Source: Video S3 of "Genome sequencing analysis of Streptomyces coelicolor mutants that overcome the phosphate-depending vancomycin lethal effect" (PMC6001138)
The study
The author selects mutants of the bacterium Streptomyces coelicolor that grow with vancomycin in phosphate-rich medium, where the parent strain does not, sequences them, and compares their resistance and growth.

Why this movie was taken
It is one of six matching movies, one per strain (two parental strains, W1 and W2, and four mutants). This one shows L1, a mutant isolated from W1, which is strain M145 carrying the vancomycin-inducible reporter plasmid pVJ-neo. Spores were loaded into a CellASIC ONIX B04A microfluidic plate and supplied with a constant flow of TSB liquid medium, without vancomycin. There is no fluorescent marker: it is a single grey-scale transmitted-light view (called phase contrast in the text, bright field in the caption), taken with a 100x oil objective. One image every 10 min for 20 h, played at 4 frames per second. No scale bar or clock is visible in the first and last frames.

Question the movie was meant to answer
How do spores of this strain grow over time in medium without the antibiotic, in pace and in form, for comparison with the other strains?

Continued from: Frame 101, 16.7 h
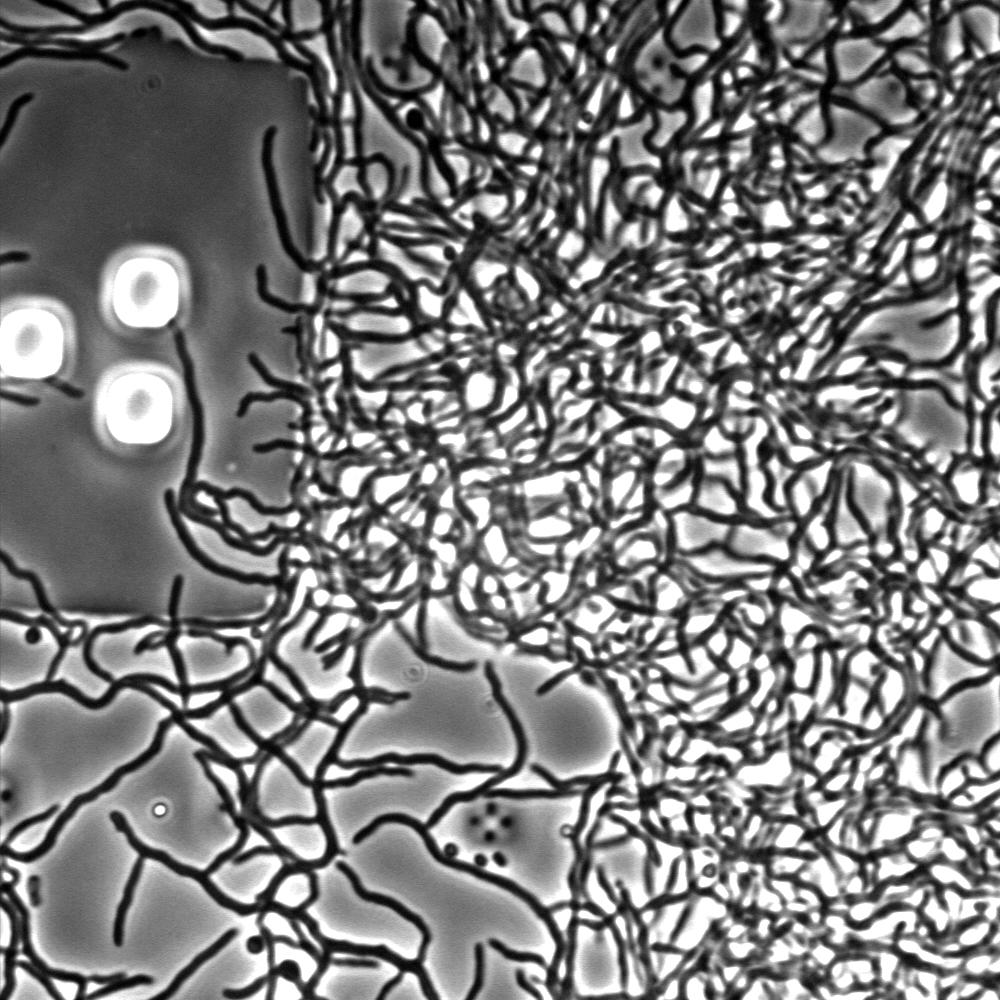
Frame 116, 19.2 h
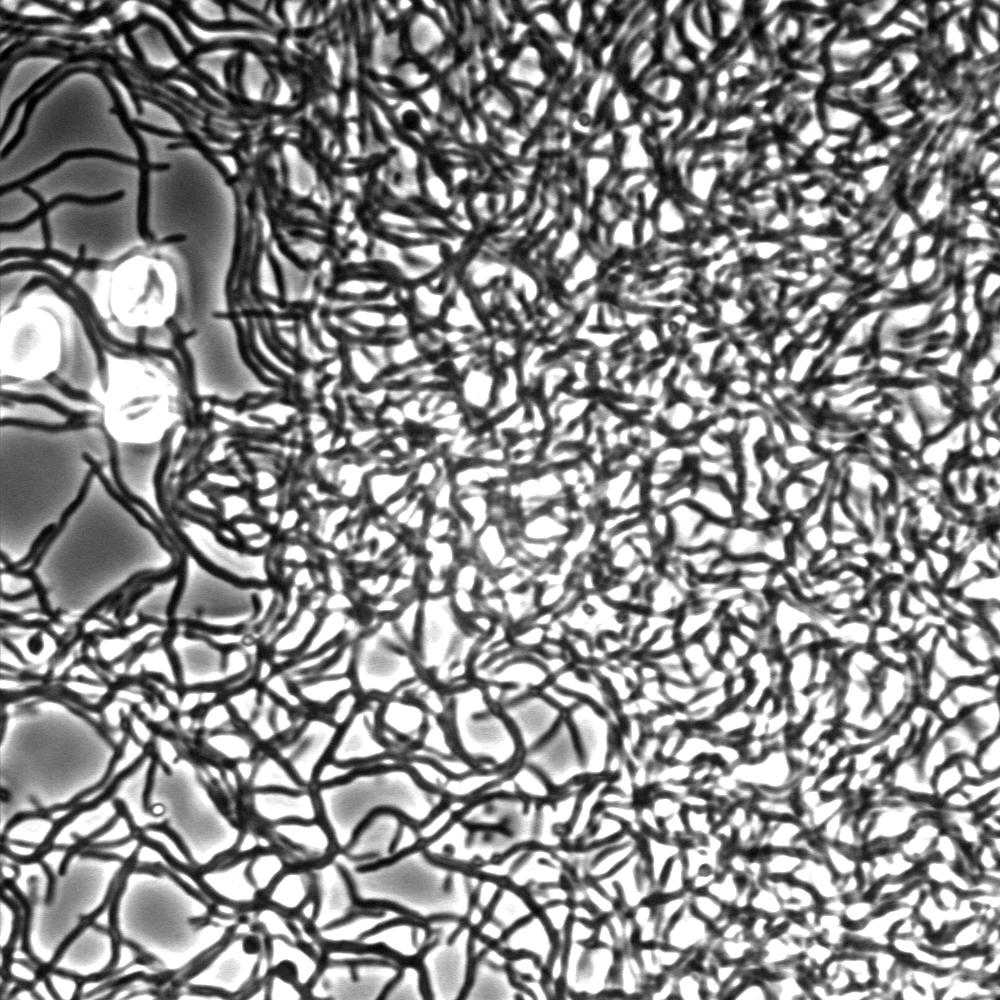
The mycelium spends its new tips in a burst of extension, then slows and buds again. New length peaks near 17 h. Branches enter the wall's gap from several sides, reach its posts and line up as parallel bundles inside its edge. Near the lower support, one branch curls almost into a ring by 18.3 h. Advance then weakens: a hypha that reaches the upper post by about 18.3 h gains little further length, while short buds appear along hyphae in the gap by 19.2 h.

This slowdown is unlike the abrupt halt after 13.0 h. It spreads over about two hours, showing first in the crowded regions and only after about 18.7 h in the sparser gap. That order fits tips running out of space first, with a falling supply or a change in growth state perhaps adding to it later. Overlap exaggerates the decline where hyphae already cover the view, so the gap is the better guide.

The straight wall edge becomes hard to trace, perhaps because crowded hyphae obscure it or pry the gap open. Dense areas overlap too much to follow single tips, but no lysis is evident. One pale spore stays inert even with hyphae beside it.

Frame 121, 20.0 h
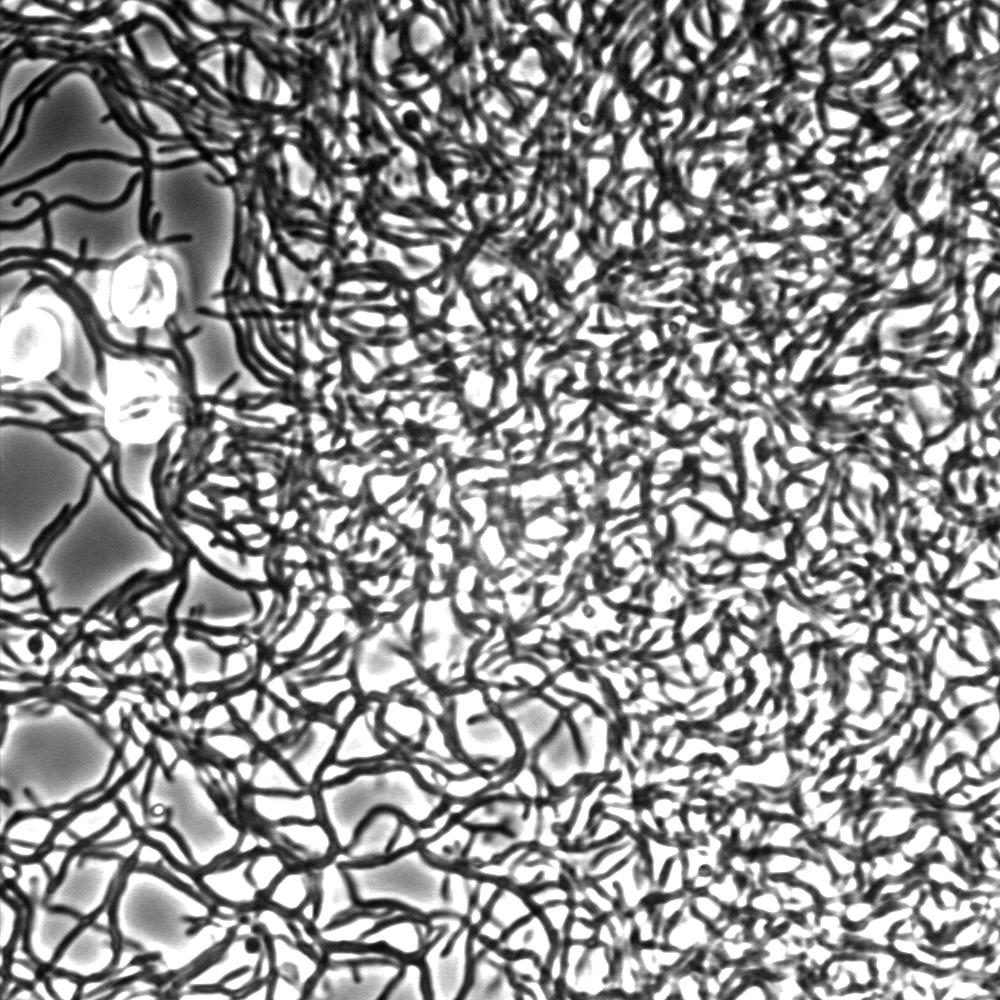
The mycelium ends the recording still growing, but slowly and mostly by infilling. In the wall's gap, one hypha crosses a neighbour and nears the dense edge, another curves up to meet the same neighbour, and a side branch curls into a hook. The hypha by the upper post gains only a little, while short buds appear beside that post and at the dense edge. Even here, where open space remains, new length accumulates at less than a fifth of its rate around 18.5 h. Crowding alone therefore does not explain the slowdown; supply may be falling, or many tips may be losing activity, though neither was measured. Tips that advance beside stalled ones show that each tip also has its own state.

The crowded mesh barely changes, perhaps because its tips lack space, but overlap hides them. No lysis or spore chains are evident, so L1 appears to remain in vegetative growth here; ordinary cross-walls would not show in this contrast. Without vancomycin it germinates unevenly yet branches vigorously; only the matching movies can show whether its resistance carries a growth cost.

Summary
*Streptomyces* L1 grows by converting spores into tip-extending hyphae, then multiplying those tips by branching. In other work, DivIVA complexes direct wall insertion at each tip; they are not labelled here. The spores activated unevenly. One carried two germ tubes by 2.5 h, and several others had germinated by 5.0 h, while many remained compact. The later of the first germling's two tubes dominated until the earlier one revived, reaching the germinated pair by 7.5 h.

Side branches appeared from about 6.3 h and built a mesh in the originally spore-rich region by 12.5 h. Invading hyphae then colonised areas where local spores stayed inert. Soon after 13.0 h growth dropped across the whole field, and by 14.2 to 14.5 h it had almost stopped in sparse and crowded regions alike. It restarted from about 14.7 h, largely as buds behind old tips, and these became long branches by 16.7 h. Hyphae also entered the wall's gap from 13.3 h. Extension declined gradually after about 17 h, and by 20.0 h hyphae filled most of the field and were growing slowly. I saw no lysis or spore chains; ordinary cross-walls would not be visible.

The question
This movie answers partly. It shows L1's own pace and form clearly: germination is staggered, with the first tubes by 2.5 h and others near 3.3 to 5.0 h (5.0 h frame). Branching begins around 6.3 h, a connected-looking mesh forms by 12.5 h, and near-complete cover follows by 20.0 h (12.5, 16.7 and 20.0 h frames). Hyphae look even in width and branch profusely, with no obvious wall defect.

The matching movie of its parent W1 gives no sign that L1 is slower. W1's first tubes become clear at about 3.5 to 4.0 h, and by 12.5 h its hyphae have added roughly a quarter of the area that L1's have. Each strain has only one field with few founding spores, and focus differs, so this does not rank the strains. Hyphae entering from outside the view, late overlap and the missing scale bar also limit any growth rate.

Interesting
1. Neighbouring spores, even within touching pairs, differ by hours in activation, and some pale ones stay inert. In other work a fraction of *S. coelicolor* spores does not germinate at all (PMC5693915). This could be bet-hedging, uneven maturation or death. The observation is firm, the cause unknown. Viability staining, longer recording and re-plating of inert spores would separate these.

2. Growth halts across the field near 14 h and restarts from buds. The L5 movie shows a similar halt near 12.7 h, again followed by budding, but the W1, W2, L2 and L4 movies do not. A flow or temperature interruption, or a metabolic switch, could cause it; surface cultures of *S. antibioticus* also show temporary growth arrests between waves of growth (PMC1249576). I am sure of the pattern and unsure of the cause. Logging flow, repeating both strains, and DivIVA-GFP imaging in *afsK* mutants would test it.

3. The isolated spore germinates near 10.0 h but makes only a short, wavy tube while nearby hyphae extend quickly. In other work some *S. coelicolor* germlings stop soon after germination, probably through inhibitors such as germicidins (PMC5693915). It may instead be intrinsically weak. It is one cell, so confidence is low. Late-germinating spores could be tracked at low density, and early ones exposed to spent medium.

